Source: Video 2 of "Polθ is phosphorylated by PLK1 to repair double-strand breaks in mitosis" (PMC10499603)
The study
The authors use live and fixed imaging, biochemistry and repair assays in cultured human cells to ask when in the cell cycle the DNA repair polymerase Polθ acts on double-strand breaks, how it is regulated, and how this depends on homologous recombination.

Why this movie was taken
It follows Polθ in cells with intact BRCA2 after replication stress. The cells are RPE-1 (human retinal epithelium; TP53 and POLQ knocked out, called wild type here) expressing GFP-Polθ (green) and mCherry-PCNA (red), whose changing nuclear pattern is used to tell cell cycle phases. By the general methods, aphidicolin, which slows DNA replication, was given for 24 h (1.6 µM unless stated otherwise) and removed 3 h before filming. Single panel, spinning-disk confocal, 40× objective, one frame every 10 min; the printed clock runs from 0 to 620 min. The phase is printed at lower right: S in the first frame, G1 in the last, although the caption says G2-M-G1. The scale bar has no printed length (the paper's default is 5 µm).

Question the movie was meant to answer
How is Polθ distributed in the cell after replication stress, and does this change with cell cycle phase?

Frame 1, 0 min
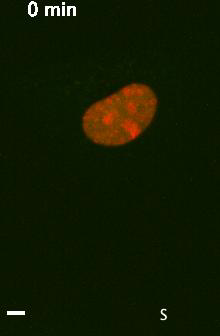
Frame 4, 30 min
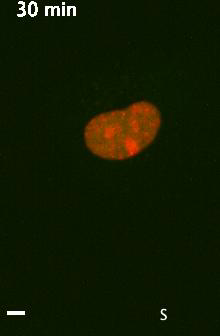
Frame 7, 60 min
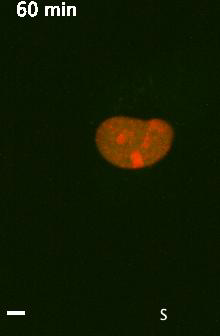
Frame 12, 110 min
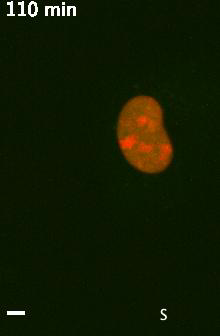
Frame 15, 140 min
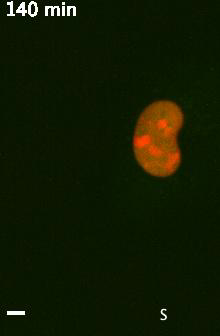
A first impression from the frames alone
The nucleus makes about one full turn in one net direction, and its notch turns with it. The notes record separate turns, but together they make a net clockwise revolution. The nuclear-edge PCNA body passes from the lower side (0-60 min) to one flank (110-140), the top (310), the other flank (370-380) and back to the bottom (400-430). The indentation stays opposite that body, and the larger lobe keeps the same handedness, so the nucleus turned rather than flipped. The notes credit cytoskeletal forces with the notch. A notch that follows the nucleus for a full turn suggests either a structural feature (lamina-weak site, fold, fixed chromatin arrangement) or a centrosome physically tied to that site. The nucleus also drifts along a curved path in the same sense, so the whole cell may be turning. The rotation comes in bursts (60-110, 300-310, 360-400 min), and the notch deepens in some of them.

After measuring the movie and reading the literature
Nucleus makes one full turn before dividing
In one cell, the nucleus turned about once around in one net direction over the seven hours before division, with its dent loosely following; none of the four other nuclei that could be measured made a full turn.

The cause of this movement cannot be tested here: there is no centrosome, microtubule, lamin or cell-edge marker. What can be tested is whether the nucleus turned, and in this one nucleus it did. Frame-to-frame registration sums to -348 degrees (clockwise) with little back-and-forth; the edge PCNA body gives -374 and the notch -366. Synthetic turns are recovered correctly. Three bright bodies keep their cyclic order through the fastest steps, so this is an in-plane turn, although one step on its own matches a mirror image slightly better. Registering every third frame gives only -252, because it fails across the fast burst.

The notch follows loosely. It is nearly absent at the start, deepens by 180 min, almost flattens at 280-290 min and forms again. It moves from roughly opposite the edge body to about 112-120 degrees from it near 290-320 min, then returns. It is not a fixed mark, and whether it has a preferred site is open; I give that 10%.

The faint green cytoplasm suggests two halves. Until about 290 min the brighter side of the cytoplasm lies by the notch and turns with it through about half a turn, as when a crawling cell re-orients. After that the two part, while the bodies turn a further 170 degrees or so, fastest at 360-400 min and stopping 30-40 min before envelope breakdown. This second half looks like rotation inside the cell. That is an inference at 55%, because the haze is only a few grey levels and its own measured direction jumps late in the movie. Migration direction does not explain the turn.

Elsewhere a full turn is seen in 0 of 4 measurable nuclei (net +150, -99, -57, -12 degrees). Two of the four turn by about 90-115 degrees in late G2, one each way, so no fixed direction is supported. Genotypes and treatments differ, and each is a single cell.

The source text does not discuss nuclear rotation, and the figures opened concern Polθ foci. Extended Data Fig. 8a shows notched nuclei in untreated cells, so a notch is not special to aphidicolin. The nearest paper opened, on RPE-1 cells, already states that nuclei rotate in prophase and that centrosome-linked invaginations occur at G2-M. What remains is a long, clear single-cell record of a known kind of movement, of modest interest.

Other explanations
1. Permanent structural notch (lamina-weak site or fold) carried by the nucleus: for, notch and bodies both go round once; against, it flattens and re-forms and slides by about 55 deg. 20%.
2. Centrosome tied to one nuclear site for the full turn: for, phase-1 match of notch and haze; against, they part in phase 2. No marker, so untested. 15%.
3. Whole cell turns for the full revolution: for, phase-1 co-turning; against, phase 2, with the weak haze as the only evidence. 20%.
4. Flip or body swap: against, three-body handedness; for, one mirror match at step 38-39. 3%.
5. Image rotation, drift or tracking error: drift cannot rotate the bodies; synthetic test clean. 1%.
6. Aphidicolin effect or fixed direction: not testable for the drug; directions differ between movies. 5%.

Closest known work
PMC10791920 (opened by passages), the nearest: RPE-1 prophase; LINC-dependent dynein loading places centrosomes on the shortest nuclear axis; states that rounding allows nuclear rotation during prophase (citing Nunes et al. 2020) and that centrosome-linked envelope invaginations occur at G2-M. Same cell line and near the time of the last burst. What is left here: a one-cell, seven-hour record of a full turn with a loosely following notch.
PMC2850381 (opened by passages): BICD2-dynein at nuclear pores in G2 and nucleus-centrosome position; no nuclear rotation hit for the searched words.
PMC8014196 (opened by keyword): review of mitotic entry; no match.
PMC6373915 (abstract opening only): nuclear orientation against Golgi direction in motile fibroblasts.
PMC7195445 (abstract opening only): front-rear polarity of the nucleus.
From memory, untested: dynein-driven nuclear rotation in fibroblasts (Levy and Holzbaur 2008) and spinning nuclei without lamin B1 (Ji et al. 2007).

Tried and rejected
Flip or identity swap (three-body order). Registration drift (synthetic test). Coarser registration (steps of 3 and 4 frames gave -252 and -372). Migration direction as driver (poor match). Direct matching of distant frames (ambiguous between turn and mirror). SV1 tracking lost at frame 4 and not counted; SV3 tracked to frame 62 only.

